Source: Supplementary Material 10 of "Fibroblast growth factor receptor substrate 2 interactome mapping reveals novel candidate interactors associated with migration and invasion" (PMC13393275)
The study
The authors ask which proteins FRS2 associates with in cells of medulloblastoma, a childhood cerebellar tumour, and how FRS2 relates to cell movement and invasion. They use live imaging, phosphoproteomics, pull-downs and proximity labelling.

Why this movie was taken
It is part of the basic description of tagged FRS2 in living cells. Human UW228 medulloblastoma cells stably overexpress FRS2 fused to mNeonGreen (shown in grey/white) and a nuclear marker, mCherry-Nuc (red). They were plated in collagen IV-coated wells (a figure legend for stills says collagen I) under regular growth conditions. Single panel, widefield microscope, 40x objective, one image every 3 min; the printed clock runs from 0 to 147 min. Scale bar 25 µm. Which of the five videos matches which still in the paper is not stated, and the colour assignment is inferred from the methods.

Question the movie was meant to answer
Where in the cell is tagged FRS2 found, and does its distribution change over time?

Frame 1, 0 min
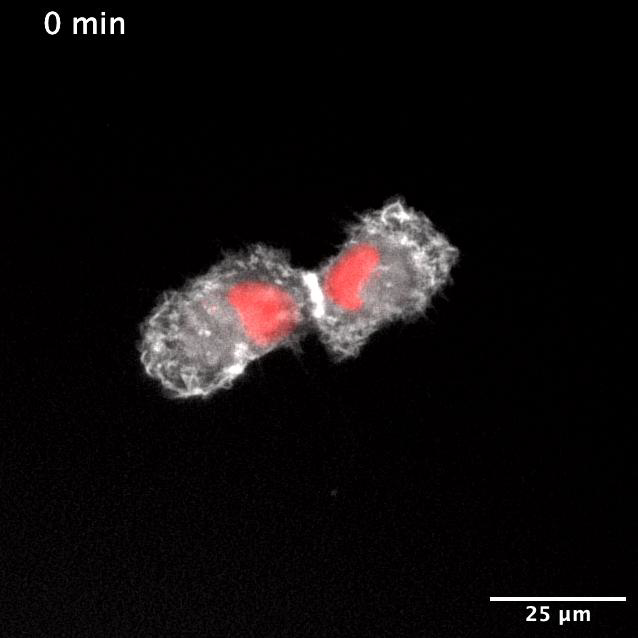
These are two UW228 medulloblastoma cells carrying tagged FRS2, the scaffold that couples FGF receptors to downstream signalling. From other work, FRS2 is anchored to the inner face of the plasma membrane through an N-terminal myristoylation sequence and binds the receptor through its PTB domain [PMC3250484]. Once the receptor phosphorylates it, FRS2 recruits GRB2 and SHP2, feeding RAS–MAPK and PI3K signalling, which can promote motility. No stimulus is described here, so the movie asks where overexpressed FRS2 resides and whether it redistributes as the cells move.

At the start, the sharpest FRS2 structures are at the cell surface: ruffle-like folds and fine spikes, densest at each cell's outer end, and a short, very bright band where the cells touch. A hazier pool beside each nucleus, with a few puncta, is slightly brighter per area than the outer 4 µm (about 1.3 times). A widefield image sums upper membrane, lower membrane and interior where the cell is thick, so this pool could be surface, vesicles or cytosol. FRS2 signal dips over the nuclei to about three quarters of that haze, so FRS2 is not concentrated there. Apposed membranes and stacked folds would also brighten any membrane protein, so enrichment at the contact is not yet shown.

The cells are near mirror images: both nuclei sit close to the contact, and their flattened or indented sides face outward, where the centrosome and Golgi probably lie. They may be sisters, but in another movie of this set two cells that met after starting apart took up the same arrangement, so shape alone does not show kinship.

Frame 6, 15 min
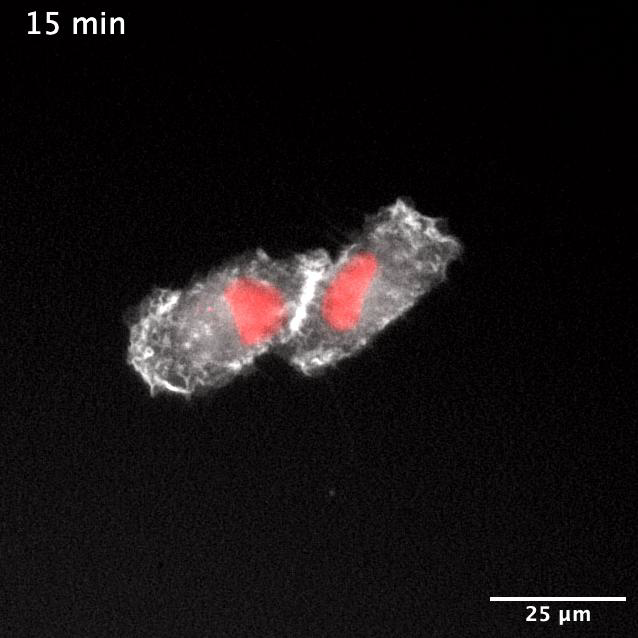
The two cells are enlarging their contact while staying polarised away from each other. Their neighbouring margins spread into the notch between them, and the FRS2-bright band lengthens from about 8 to 13 µm and swings to a new angle. It is broad and patchy at 3–6 min, then a cleaner line from 12 min, as if overlapping protrusions had sorted into one apposed interface. Cadherin adhesion probably holds such an interface, but it is not labelled here. FRS2 stays bright along the longer band, which fits either recruitment or simply more doubled membrane.

At the outer ends, FRS2-marked folds rearrange between every 3 min image, consistent with rapid, probably Rac-driven actin ruffling. One fold in the left cell closes into a ring at 6 min and is gone by 9 min, possibly a macropinocytic cup, though uptake is not shown. This ruffling yields little travel: the left cell's outer edge gains only about 2 µm. FRS2 therefore follows the moving membrane, without a clear shift to the interior.

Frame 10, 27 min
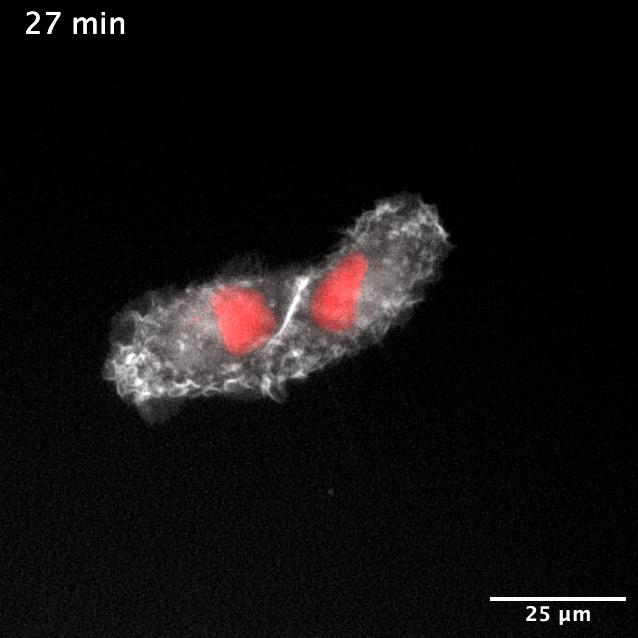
The left cell now turns its ruffling into net advance and the pair begins to shift with it. Its outer edge gains about 4 µm, mostly at 18–21 and 24–27 min, and its nucleus follows by about 3 µm. The right cell's nucleus moves about 2 µm the same way while its outer flank draws in slightly, so the contact probably transmits pull, although independent retraction would look similar.

By 27 min the left cell has pushed out thin, flat lamellae, probably Arp2/3-driven. FRS2 is faint in them and bright in the folds just behind, so brightness seems to follow stacked membrane rather than the protruding edge itself.

The cells' margins close the remaining notch by 24 min. Their interface thins from a thick band to a fine line at nearly constant length, probably as folds smooth out or the junction stands more upright. That favours membrane geometry over progressive FRS2 recruitment, with no clear move to the interior.

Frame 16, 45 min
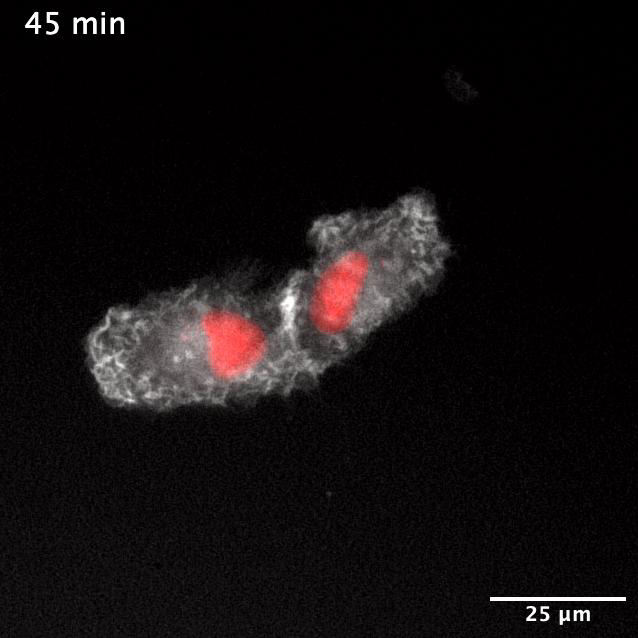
The left cell keeps advancing, but it now pulls away from its partner instead of carrying it along. Its outer edge gains about 3–4 µm unevenly, and its nucleus moves nearly 5 µm, mostly by 36 min, while the right nucleus stays almost still, so the nuclei separate from about 19 to 22 µm. That weakens my earlier idea of pull transmitted through the junction.

Over the same minutes the interface turns, thickens and loses its lower part: by 45 min a core of about 10 µm remains at the upper end, with only faint strands below, and the notch reopens. The cells are probably loosening or tilting their junction under tension. The surviving core stays just over twice as bright as the cell average, so FRS2 there is neither dispersing nor clearly building up. Folded or upright membrane would explain this, as would retention.

The left cell's flat lamellae have largely given way to folds at its outer end. The faint fringe already present along its upper flank splays into a fan of fine FRS2-marked fibres as the thicker cell margin draws away from it, probably retraction fibres left attached to the collagen. The right cell builds a new ruffling lobe beside the notch, a side protrusion competing with its outer end. FRS2 stays brightest in folds and contact, with the haze beside the nucleus little changed.

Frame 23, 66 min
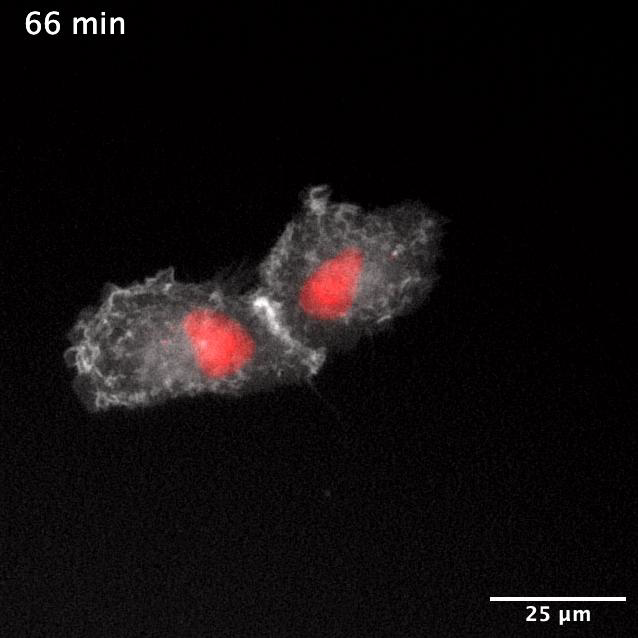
The right cell has shifted its protrusive effort to the side, and the pair has rebuilt its junction. The lobe beside the notch, still compact at 54 min, spreads by 66 min into a broad sheet along the inner flank. The outer end keeps dense folds until 63 min, then loses most of them within one 3 min image, leaving a smoother, fainter margin. Rac activity has probably moved to the side, since such a switch within minutes fits actin signalling better than changes in FRS2 amount. The right nucleus shifts about 2 µm in the direction the left cell is travelling.

The interface stays broken through 54 min, gathers into a dense FRS2 patch at its upper end by 63 min, then becomes one continuous band of about 17 µm. The loosening I described was therefore temporary. New membrane overlap sorting into a junction would explain both steps, without excluding FRS2 recruitment.

The left cell gains another 3–4 µm at its outer edge, unevenly, and its nucleus follows by nearly 3 µm. A thin FRS2-marked strand now trails from the lower corner of the contact, probably a retraction fibre. The left cell's few inner puncta fade, perhaps through trafficking or focus, while one FRS2 punctum brightens beside the right nucleus at 63–66 min. In the left cell the balance between the haze by the nucleus and the outer margin stays as before. In the right cell the outer margin dims, so the haze now stands out against it.

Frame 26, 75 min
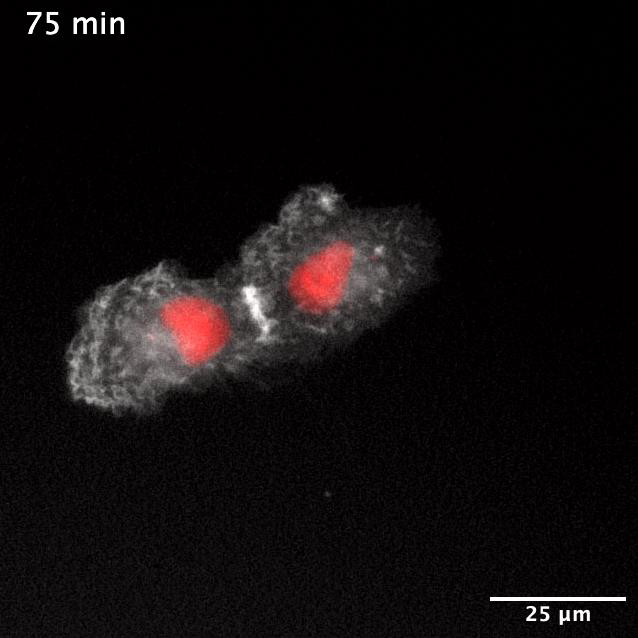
The left cell now brings its body up behind a front that has stopped gaining ground. Its nucleus moves about 5 µm toward the outer end, mostly after 69 min, while the ruffled edge stays roughly in place, probably through actomyosin contraction at the rear or nuclear pulling.

The contact loses its lower half as the left cell's rear corner smooths into the pair's margin by 72 min. The FRS2 band shrinks from about 17 to 10–12 µm and becomes compact and slightly brighter, from about 2.4 to 2.6 times the cell average. Packing of existing membrane or a more upright junction would do this, but so could retention of FRS2 there.

The right cell increasingly turns toward its partner. Its inner flank advances about 4–5 µm and its nucleus follows by about 2 µm. Behind them, its former outer front flattens into a smooth sheet with little FRS2 signal, while its outermost edge draws back only a few micrometres. The sheet is probably a front that has stopped ruffling and become a trailing rear, still held by the collagen. One bright FRS2 punctum sits beside its nucleus, next to a punctum of the nuclear marker; it may be an endosome or lysosome. The haze by this nucleus now outshines the outer margin by almost twofold, but because the margin has thinned, not because FRS2 has moved inward.

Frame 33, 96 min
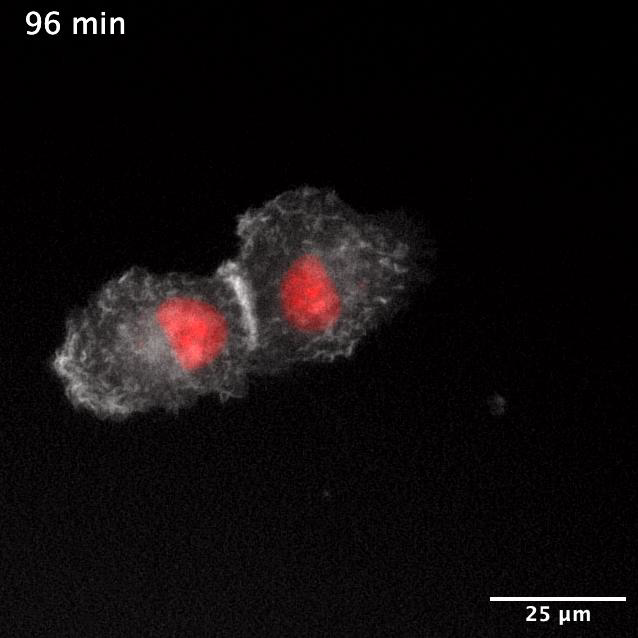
The pair is rebuilding its junction upward into the notch. FRS2 at the contact turns patchy at 81 min, then extends at its upper end from 84 min into a smooth band. By 96 min it is about 16–18 µm long, up from 10–12, and broader at the top. The band dims by about a fifth, but the cells' FRS2 signal falls nearly as much, so the junction still stands at about 2.5 times the cell average. A longer band at almost unchanged relative brightness means more FRS2-bearing membrane in the contact. A lengthening or tilting interface would supply it, and recruitment would look the same.

The right cell flattens and broadens its inner lobe into a rounded lamella rimmed by fine ruffles. Its nucleus moves almost 4 µm, mostly between 81 and 90 min, and changes from teardrop to oval, probably as cytoskeletal forces on it shift. Its old outer end is now a wide, faint sheet with a frayed edge. Short folds reappear on that side and along the lower flank, but the outer ones lie at the margin of the thick cell body, inside the sheet. They probably form where the body pulls away rather than at a renewed front, so the switch in polarity largely holds.

The left cell's front gains about 2–3 µm and its nucleus barely moves. The right cell's bright punctum stays beside its nucleus but weakens. FRS2 shows no lasting inward shift.

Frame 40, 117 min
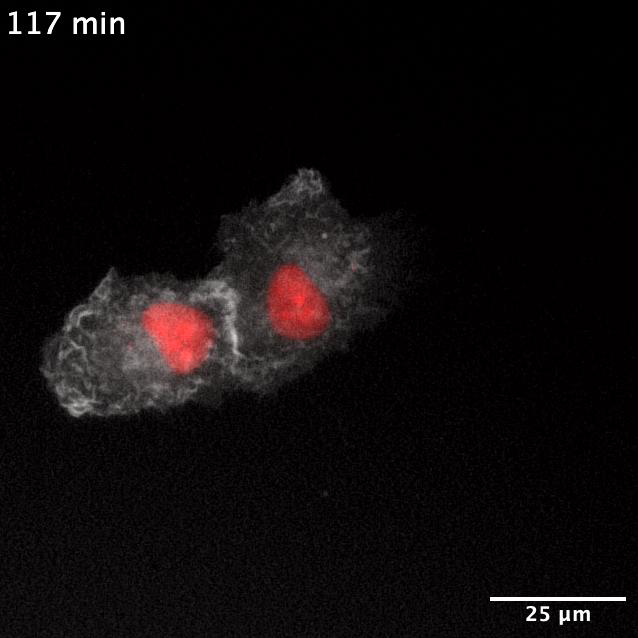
The pair now shifts as a unit toward the left cell's outer end, which revives the coupling I had doubted. The contact and both nuclei each move about 2.5–3 µm that way, while the left front gains only about 1.5 µm, so the bodies are catching up with the front. Junctional pull could do this, but so could the right cell crawling after its partner.

The right cell again favours its inner side. Its rounded lamella draws out into a ruffled peak about 3–4 µm farther out. On the opposite side, the flat sheet left at its old outer end grows fainter and narrower, and the thick body moves off it, as expected of a retracting rear. At 114 min FRS2 traces a sharp line along the inner margin; by 117 min a dim, flat sheet extends beyond the line's position, probably new lamella in which less membrane is stacked.

The junction stays a smooth band until 111 min, though its upper tip bends over the left cell's shoulder from about 102 min and becomes a clear hook by 114–117 min, probably as margins overlap or fold. The left cell's outer ruffles coarsen into curled folds. One small FRS2 punctum is clear beside the right nucleus and travels with it. FRS2 otherwise follows these shape changes, without sustained inward movement.

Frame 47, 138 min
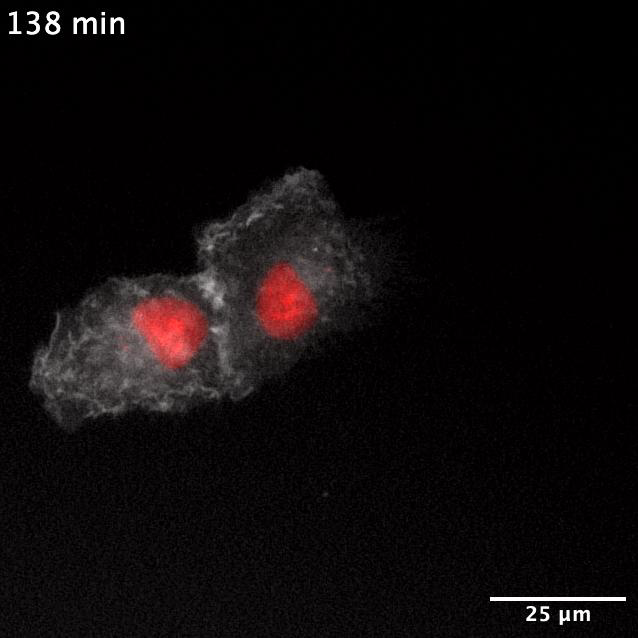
The pair keeps shifting toward the left cell's outer end until about 132 min, as its earlier coupled motion suggested, then stops. The left front, contact and both nuclei each move about 2 µm that way, while the right cell's lower flank draws in. Rear retraction fits either junctional pull or active crawling.

The right cell also pushes its inner shoulder over the notch. The margin ruffles at 120 min, smooths by 126 min, then advances about 4 µm, mostly after 132 min, so its protrusive activity comes in bursts and continues after the shared travel ends. At the lower corner of the contact, a small FRS2-rich ring appears at 120 min, becomes a tuft at 123–126 min and fades by 129 min, possibly another macropinocytic-type ruffle; uptake is not shown.

The junction keeps its hook until about 129 min, then straightens into a band spanning nearly the whole contact. FRS2 splits into clumps at 135 min and by 138 min stays bright mainly near the upper end, at about 2.4 times the cell average, while the lower part fades to about 2. The contact is therefore breaking up from below, through folding or loosening. The left cell's coarse folds become finer, and a thin, FRS2-faint lamella spreads at its lower front. The single punctum stays beside the right nucleus, with no sign of FRS2 moving inward.

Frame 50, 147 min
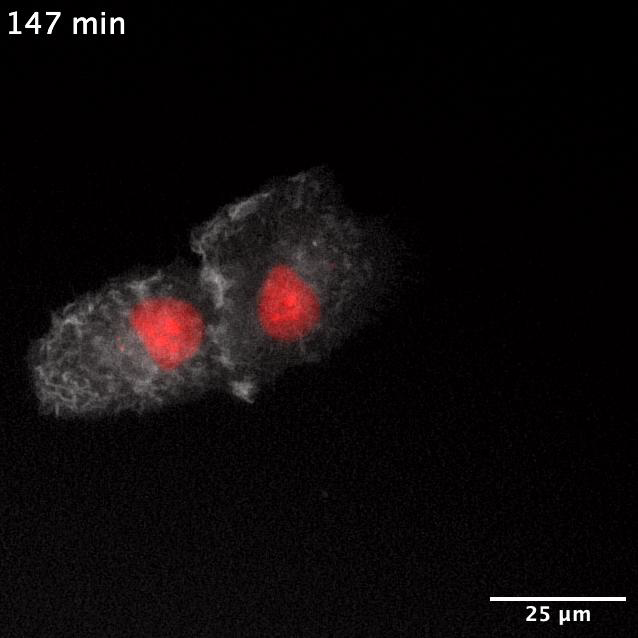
The pair's shared travel remains stopped, as it has been since about 132 min, though both cells keep remodelling their surfaces. Both nuclei and the left front move less than about 1 µm, so the coupled drift came in a bout, and its cause remains open.

The left cell withdraws the thin lamella at its lower front by 141 min, and coarse, FRS2-bright loops crowd there through 144 min. A sheet that folds back, probably by actin retrograde flow after losing its hold on the collagen, would turn faint FRS2 bright without recruitment.

The junction breaks from a band into a compact upper patch and dimmer lower fragments. At its lower corner, an FRS2-rich tuft appears at 141 min, is lost at 144 min and returns by 147 min, another short-lived ruffle. The right cell's inner margin gathers into a sharper FRS2 line.

Over the whole movie, the sharp FRS2 structures stay in folds and contact and change with them, while a haze persists beside each nucleus. The outer 3 µm of the pair holds about a fifth to a quarter of the signal throughout, close to 0.7 times its share of area, so no overall shift inward or outward occurs. In the left cell the haze stays about 1.2–1.6 times as bright as its outer margin; in the right cell this ratio rises only because that margin flattens. Lacking a membrane reference, this cannot separate enrichment from stacked membrane.

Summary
FRS2 is a membrane-anchored scaffold that links activated FGF receptors to MAPK and PI3K signalling. These two UW228 cells carry it on a constantly remodelled surface. At 0 min they point away from each other, ruffling at their outer ends and sharing a short, FRS2-bright contact.

The left cell keeps this polarity. Its front advances about 19–20 µm in bouts and its nucleus about 17 µm. The right cell repolarises: a side lobe arises by 45 min and spreads by 66 min, just as the outer end loses most of its folds (63–66 min). That end then flattens into a wide, FRS2-faint sheet, probably a trailing rear, which the cell body leaves behind. Its nucleus ends about 12 µm along the partner's path. Whether the junction pulls it or it crawls there remains open; the shared travel stops at about 132 min.

The contact is remade repeatedly: a fine line at 27 min, reduced and broken at 45–54 min, compact at 75 min, hooked at 117 min and fragmented at 147 min. Rac-driven actin ruffling, actomyosin contraction and cadherin adhesion probably drive these changes, but none was labelled.

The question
The movie answers partly. Tagged FRS2 is sharpest and brightest in ruffles, fine spikes and the cell contact, but a diffuse pool beside each nucleus is as bright per area as the outer margin, or brighter, with few puncta (0, 27, 75 min). Widefield imaging cannot say whether that pool is membrane above and below a thick region, vesicles or cytosol. Endogenous FRS2 in Hep3B cells is likewise mainly at the plasma membrane, with some diffuse and vesicle-like staining [PMC3250484]. FRS2 signal is lower over the nuclei than beside them, so there is no nuclear accumulation; membrane above and below could supply what remains.

The local pattern changes within minutes as membrane folds, spreads or apposes. No lasting inward shift appears: the outer 3 µm keeps nearly the same signal for its area from 0 to 147 min. In the right cell the haze comes to outshine the outer margin, but because that margin thins (66–81 min).

True enrichment cannot be separated from stacked membrane without a membrane reference. Total FRS2 signal also falls steadily by about 45%, probably through bleaching, so only relative brightness is informative. Relative to the cell average the contact goes from about 2 (clipped, so too low) to 2.6 at 75–90 min and 2.2–2.3 by 117 min, which neither excludes nor shows recruitment. These are two overexpressing, unstimulated cells, so endogenous behaviour and FGF responses remain untested.

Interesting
The right cell turns from facing away from its partner to protruding along its inner flank (45–117 min), while its old front becomes a faint, flat rear. In neural crest, N-cadherin contact lowers Rac1 activity at the contact and raises it at the free edge [PMC2913244]; this cell may be escaping such polarity or following its neighbour. The change is clear; the cause is not. Severing the contact by laser, or imaging a Rac sensor with a centrosome marker, would separate these.

The contact cycles between line, fragments and compact band (27, 75, 147 min), suggesting a dynamic adhesion that may also hold FRS2. In another movie of this set, two cells that start apart meet and form a similar FRS2-bright line, so such a line does not require a recent division. Remodelling is clear, retention uncertain. A co-expressed inert membrane-anchored fluorophore, a cadherin label and photobleaching recovery would test it; a myristoylation-dead FRS2 would test anchoring.

Small puncta of the mCherry nuclear marker lie outside both nuclei, on their outward sides, from 0 min in the left cell and from about 36 min in the right. An FRS2 punctum also stays near the right nucleus from 63 min to the end, close to the mCherry one at first. The mCherry puncta may be lysosomes, where mCherry keeps fluorescing [PMC3931630], or less likely micronuclei. I am fairly sure they are real, unsure what they are. LysoTracker and a DNA dye would distinguish them.

